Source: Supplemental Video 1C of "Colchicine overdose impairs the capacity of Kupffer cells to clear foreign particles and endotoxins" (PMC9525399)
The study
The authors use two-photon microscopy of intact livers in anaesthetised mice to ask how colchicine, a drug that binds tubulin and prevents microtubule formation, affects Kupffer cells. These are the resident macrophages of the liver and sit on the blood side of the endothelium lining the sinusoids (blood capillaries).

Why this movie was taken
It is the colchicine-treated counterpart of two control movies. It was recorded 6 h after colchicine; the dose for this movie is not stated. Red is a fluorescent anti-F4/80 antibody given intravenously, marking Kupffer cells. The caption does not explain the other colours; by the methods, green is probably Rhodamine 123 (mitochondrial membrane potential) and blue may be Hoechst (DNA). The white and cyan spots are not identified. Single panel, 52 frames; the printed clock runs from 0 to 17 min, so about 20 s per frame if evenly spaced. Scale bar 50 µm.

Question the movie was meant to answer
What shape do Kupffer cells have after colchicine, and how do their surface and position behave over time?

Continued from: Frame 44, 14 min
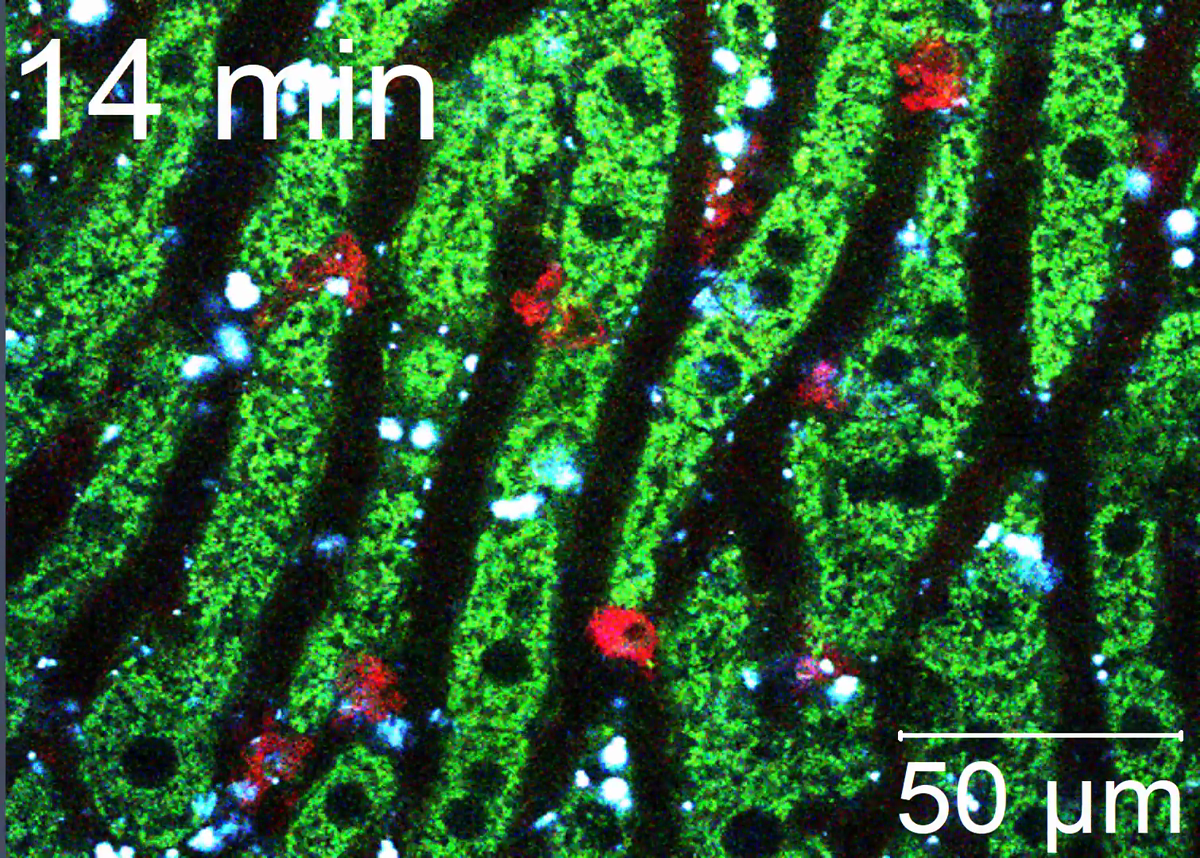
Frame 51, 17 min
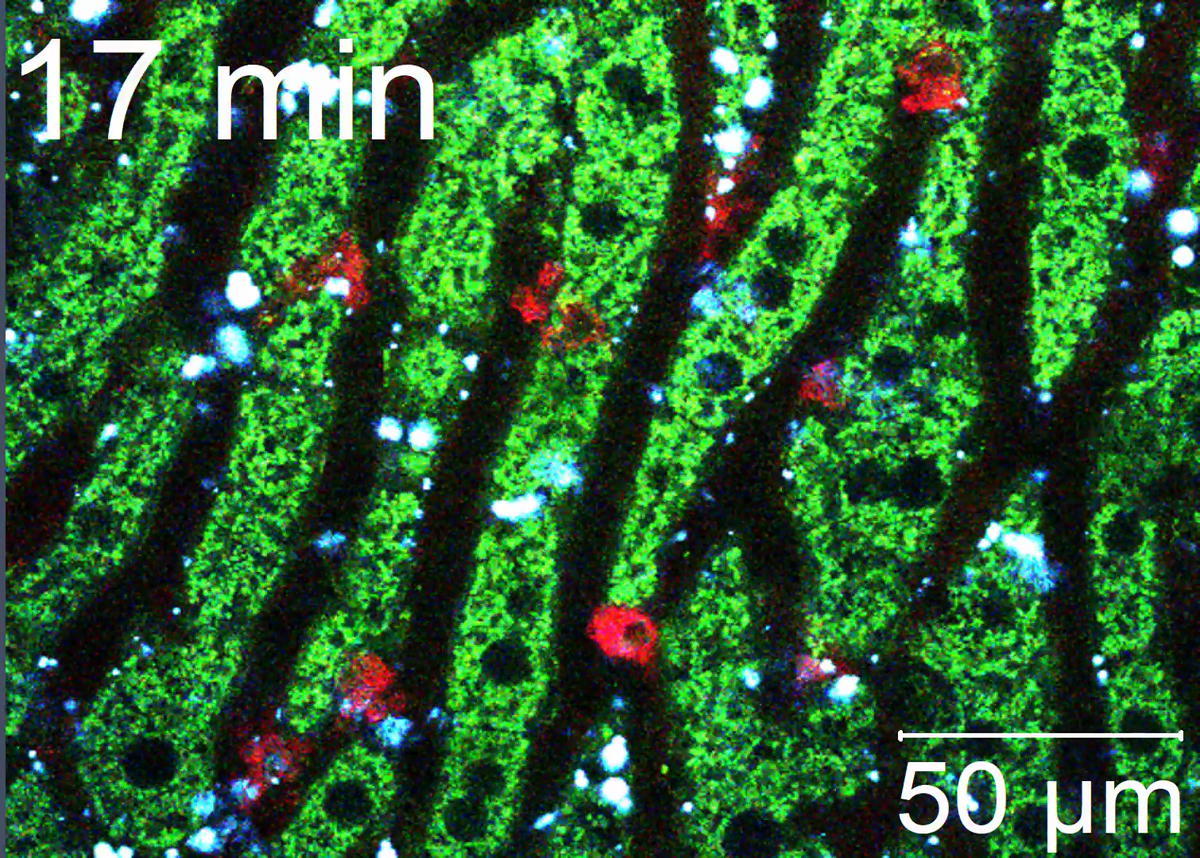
The Kupffer cells end the movie in the places where they began: over 17 min none of the tracked cell bodies shifts its centre by more than about 1 µm. The nearly round cell finally loses most of its process: it is still visible at about 15 min and is a stub or gone by 16–17 min, so it lasted about 10 min. Its dark interior is unchanged.

The lobed cell becomes lopsided as one lobe goes on shrinking, to a little over half its early area, and the F4/80 cap over its dark interior fades. Hepatocyte signal mixes with that fading part, so a slow focal shift may add to a real retraction. The central cell keeps its lobes and ring, and the stretched cell keeps its bridge, though both are fainter.

Together, these cells show mostly compact bodies, firm anchorage and sparse, short protrusions. The companion control shows elongated F4/80-positive cells with much more changeable outlines, so the compact, quiet state fits a colchicine effect, with one field for each condition.

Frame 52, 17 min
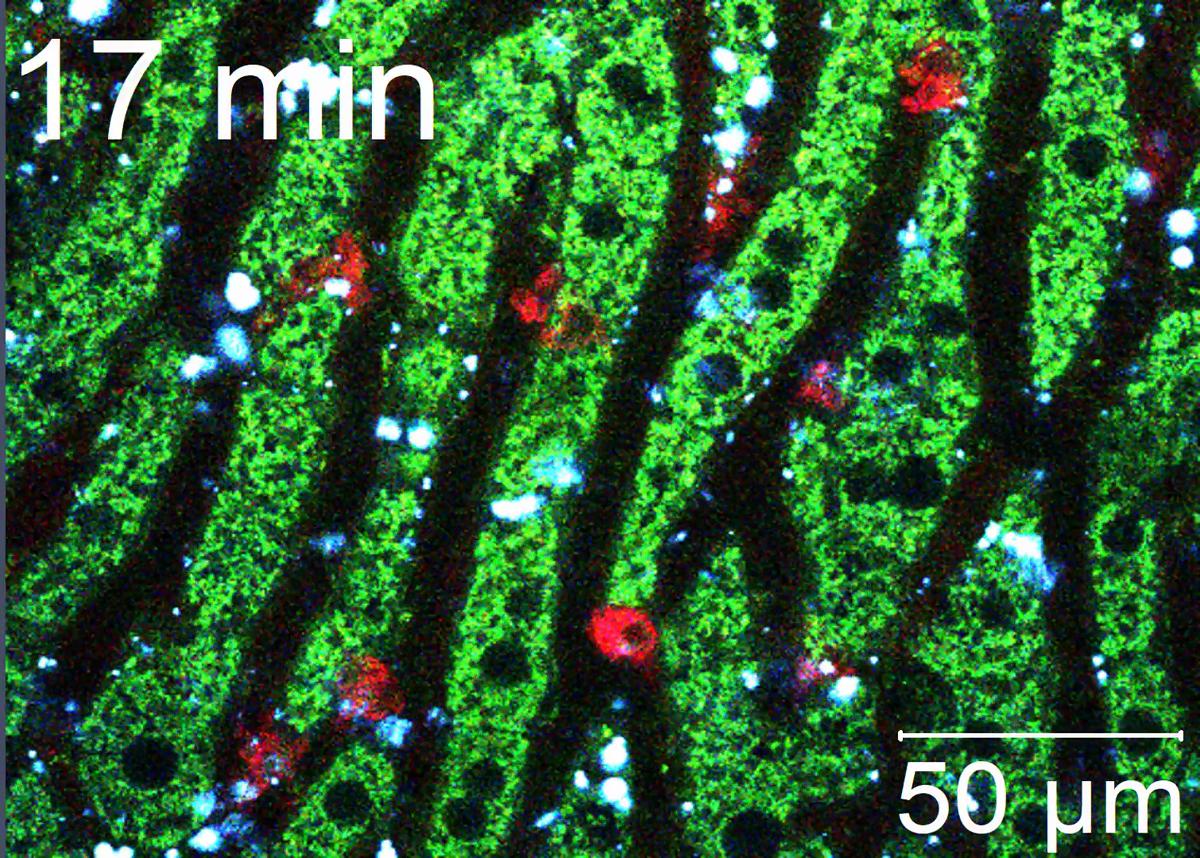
The Kupffer cells hold their positions over this last interval, probably about 20 s, and show no clear new protrusion or retraction. The nearly round cell keeps its compact outline and dark interior. The central cell keeps its sinusoidal lobes, while its part against the hepatocyte plate is less sharply ring-like, a difference small enough to come from the section.

The lobed cell keeps its reduced lobe and faint cap, so the lopsidedness it has built up over several minutes is not a one-frame fluctuation. The stretched cell's bridge is slightly more continuous, so its patchiness in my last note was probably a brief change in signal.

This supports reading only changes that last for minutes as real edge activity. Such activity probably depends on actin, while persistent attachment would explain why the bodies stay put. Hepatocytes still retain their granular mitochondrial signal, so the quiet interval shows no sign of acute energy failure.

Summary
Kupffer cells sit mainly on the blood side of the sinusoidal endothelium. There, actin drives edge movement, and microtubules normally help support long processes. Six hours after colchicine, most F4/80-positive cells were compact, round or lobed, and their outlines changed little. A few real surface events stood out. The stretched cell flattened its end ring by 1 min, while its bridge across the hepatocyte plate held throughout. A cell with rounded loops put out a blunt lobe of about 3 µm at 4–5 min and withdrew it by 6 min. The nearly round cell extended a process of about 2.5 µm at 6 min, kept it for about 10 min and had mostly lost it by 16–17 min. The lobed cell slowly lost much of one lobe after about 8 min, partly perhaps through a focal shift. Every tracked body stayed within about 1 µm of its starting place. This fits weak, local actomyosin activity on stable adhesions, probably with little microtubule support, although neither cytoskeleton was labelled. Hepatocytes kept their granular, probable Rhodamine 123 signal, so their mitochondria showed no obvious acute failure.

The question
After colchicine, most Kupffer cells here are compact, rounded or lobed, with few long processes; the nearly round cell is the clearest example. Their surfaces are quiet but not frozen. F4/80 outlines one minute apart overlap by about 84%, almost as much as interleaved frames from the same short window (87%). In the F4/80 control movie the overlap is about 60%, against 73%, and the largest labelled bodies are elongated, about 20–45 µm long compared with 13–19 µm here. Positions do not change: no cell moves along its sinusoid between 0 and 17 min. One stretched cell shows that rounding is not uniform.

The contrast therefore supports reduced protrusion and motility after colchicine. Its limits are one field per condition, a dimmer F4/80 signal and more focal change in the control, and a single optical section that can hide processes.

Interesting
1. The stretched cell keeps its bridge across a hepatocyte plate while others are compact. It might retain stable microtubules or strong adhesions. In normal liver, Kupffer cells also place part of their body outside the vessel, next to stellate cells and hepatocytes (PMC7527534), so the bridge could be such a part. The persistence is clear; the cause is a guess. Z-stacks with endothelial labelling, then staining for acetylated tubulin and adhesion proteins, would test this.

2. The nearly round, lobed and central cells each keep a dark interior in the same place for 17 min. A nucleus or long-lived vacuole is likelier than fresh engulfment (moderate confidence). A nuclear dye, a lysosomal probe and a blood-borne fluid tracer would separate these.

3. The quiet surfaces are not what microtubule loss must do to a macrophage: in cultured macrophages, nocodazole widened membrane ruffles (PMC9866147). Colchicine in the liver may calm Kupffer cells by raising contractility, or indirectly, for example through injured neighbours (low confidence). Imaging actin and RhoA activity in Kupffer cells, with a ROCK inhibitor given after colchicine, would test this.

